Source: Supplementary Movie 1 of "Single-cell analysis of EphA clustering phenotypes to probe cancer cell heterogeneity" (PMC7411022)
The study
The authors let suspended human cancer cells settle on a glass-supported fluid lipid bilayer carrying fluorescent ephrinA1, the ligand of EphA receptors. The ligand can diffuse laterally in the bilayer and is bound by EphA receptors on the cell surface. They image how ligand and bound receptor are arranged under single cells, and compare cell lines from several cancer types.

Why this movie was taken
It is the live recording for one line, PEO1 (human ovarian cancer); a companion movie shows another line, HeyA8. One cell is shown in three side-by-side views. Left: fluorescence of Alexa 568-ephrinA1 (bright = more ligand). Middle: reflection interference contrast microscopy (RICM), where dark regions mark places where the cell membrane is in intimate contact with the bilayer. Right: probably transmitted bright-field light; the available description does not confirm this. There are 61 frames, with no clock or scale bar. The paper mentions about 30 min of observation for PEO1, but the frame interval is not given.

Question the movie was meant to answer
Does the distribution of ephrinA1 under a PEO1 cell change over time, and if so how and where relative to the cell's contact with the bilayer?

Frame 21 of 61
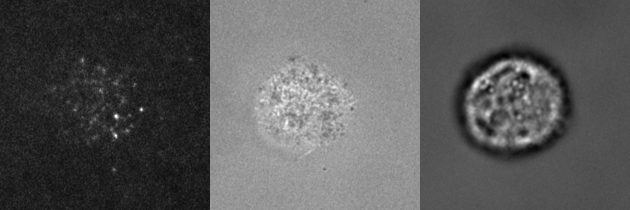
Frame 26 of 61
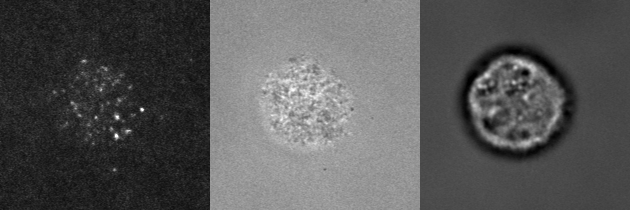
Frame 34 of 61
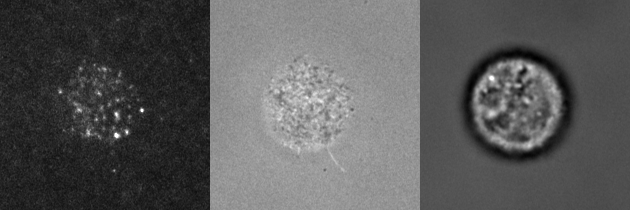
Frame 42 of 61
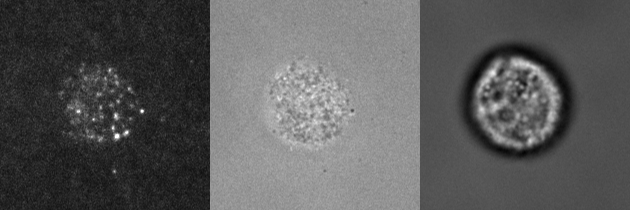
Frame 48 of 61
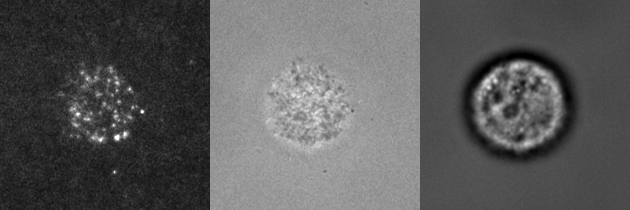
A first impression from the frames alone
Ligand-rich close contacts outlast ligand-poor ones. According to the earlier notes, about three-quarters of dark contact rich in ligand is still dark six frames later, against under half of ligand-poor dark contact. The match between ligand and close contact is absent at frame 1 and develops with time. Inference: multivalent EphA bonds may pin a restless, corrugated membrane, giving feedback between tight gap and binding. The reverse is also possible, with long-lived contacts simply having more time to collect ligand.

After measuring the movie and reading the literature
Close contacts rich in ligand last longer
Under the two cancer cells filmed, one from each of two cell lines, close-contact spots holding clustered ephrinA1 last for minutes and go when the ephrinA1 goes, while spots with little ephrinA1 are shallower and mostly gone sooner; what holds them is untested.

What is missing comes first. Whether EphA bonds hold the membrane needs bilayers without ephrinA1, clustering-deficient receptor or blocked actin. None was filmed, and there is one cell per line.

A cell landing on a fluid bilayer touches it through a flickering underside. Do touch points that have gathered ephrinA1 last longer? In both cells, yes. In the PEO1 cell, after correcting 5 px of drift, 62% of ligand-rich dark contact is still dark 3 min later against 34% of ligand-poor, with chance 30%. The sign holds in 35 of 35 start frames from frame 21 and 26 of 27 tiles; in the HeyA8 cell (76% against 19%) in 35 of 35 and 34 of 35. Rotating the ligand map removes it. The match is absent at frame 1 and grows to about 0.6. Before frame 21 the matched PEO1 difference is only 49% against 46%.

'Dark' is relative in PEO1: ligand-poor dark patches are brighter than the cell-free background on average, so part of the contrast is close contact against shallow texture.

The proposed refutation was run. Matching on up to ten minutes of contact history left 53% against 36% (CI of difference 13-21 points), and 51% against 25% in HeyA8. About 40% of the PEO1 gap is thus depth and history.

Contact and ligand behave as one structure. When ligand stays, 83% of contact stays; when it leaves, 21%, no better than contact that never had it. This speaks against contacts that endure by themselves and simply collect ligand. In PEO1 ligand also predicts later contact and not the reverse; HeyA8 after frame 20 shows both.

Other measurements go against ligand in the lead. At onsets with a visible order, contact darkens first in 16 of 19 (47 onsets in all, 28 within one frame), although RICM saturation may exaggerate this. Many events have a bright neighbour, so puncta may be moving in with their contact. A simulated hidden slow contact that ligand merely follows reproduces the regression, and static bright specks are themselves dark in RICM. Pinning by bonds is therefore about even odds.

The paper shows static colocalisation and ephrin kymographs, not contact lifetimes. The nearest opened work finds that CD58 accumulation correlates with close-contact track length in T cells (r=0.75); theory describes the binding-gap feedback. Eight searches found no Eph measurement of this. It is a new case of a known kind.

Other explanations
1. Hidden common cause, e.g. a moving actin-anchored protrusion that both holds contact and gathers EphA: ~30%. For: authors ascribe dynamics to cytoskeletal transport; simulation; contact-first onsets and co-moving puncta. Against: nothing in these movies excludes it.
2. Optical: dense protein or vesicles at puncta look dark in RICM without a smaller gap: ~10% as main cause. For: two static specks are both bright and dark (131/38, 63/25 filtered grey levels); darkness goes when ligand goes. Against: RICM dose-response saturates, HeyA8 plaques are evenly dark; at some onsets darkening comes before ligand. In-cell darkness at matched ligand is not greater than the speck's, so not excluded.
3. Long-lived contacts merely accumulate ligand: ~10% as sole cause. For: onset order and HeyA8 contact->ligand coefficient. Against: survives history matching; ligand-lost contacts do not persist (0.21, 0.08); no contact->ligand prediction in PEO1 after frame 20, while simulations of accumulation gave 0.17-0.67. In PEO1 frames 6-20 the 3-frame coefficients are both small and similar (0.067, 0.073).
4. Thresholding: ligand-poor 'contacts' are shallow texture. True in part; depth/history accounts for ~40% of the PEO1 gap. Not camera noise: SD 11-14.6 in cell vs ~2 outside.
5. Drift, misregistration, radial layout: rejected.

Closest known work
Nearest: PMC10036606 (opened in passages; T cells on bilayers): for each contact of TCR-deficient cells, maximum CD58 fluorescence and track length correlate (r=0.75), and the authors conclude persistence depends on CD2/CD58 accumulation; CD2-knockout contacts are smaller. Same: ligand accumulation goes with contact lifetime. Differs: T-cell adhesion pair, TIRF glycocalyx holes, genetic controls. It credits Cai et al. (not opened) with TCR-dependent contact stabilisation.
PMC10673186 (opened in passages): complexes suppress membrane fluctuation and favour more binding; says predicted by theory and confirmed for CD47-SIRPa. Differs: no Eph, no contact lifetimes in cells.
PMC8397371 (opened in passages): ephrinA1:EphA2 on bilayer corrals with RICM images; no contact lifetime in the passages returned.
PMC4361759 (abstract only): T-cell membrane motion near surfaces.
Left as new: the time-resolved, history-matched link for EphA/ephrinA1 in two carcinoma cells.

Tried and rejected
Drift as cause (corrected, effect remains). Channel offset (peak within 1 px of zero). Radial arrangement (rotation). Dim early fluorescence as cause of absent early match. Duration/depth as full explanation. My earlier reading that no order could be claimed at onset was replaced after a check: 16 of 19 ordered onsets are contact-first. Speck fits in checks used wrong coordinates and are discarded. First prognostic run failed on a missing module, redone in a check. HeyA8 peak tracking is poor on large plaques (S6 0.17 vs 0.03).

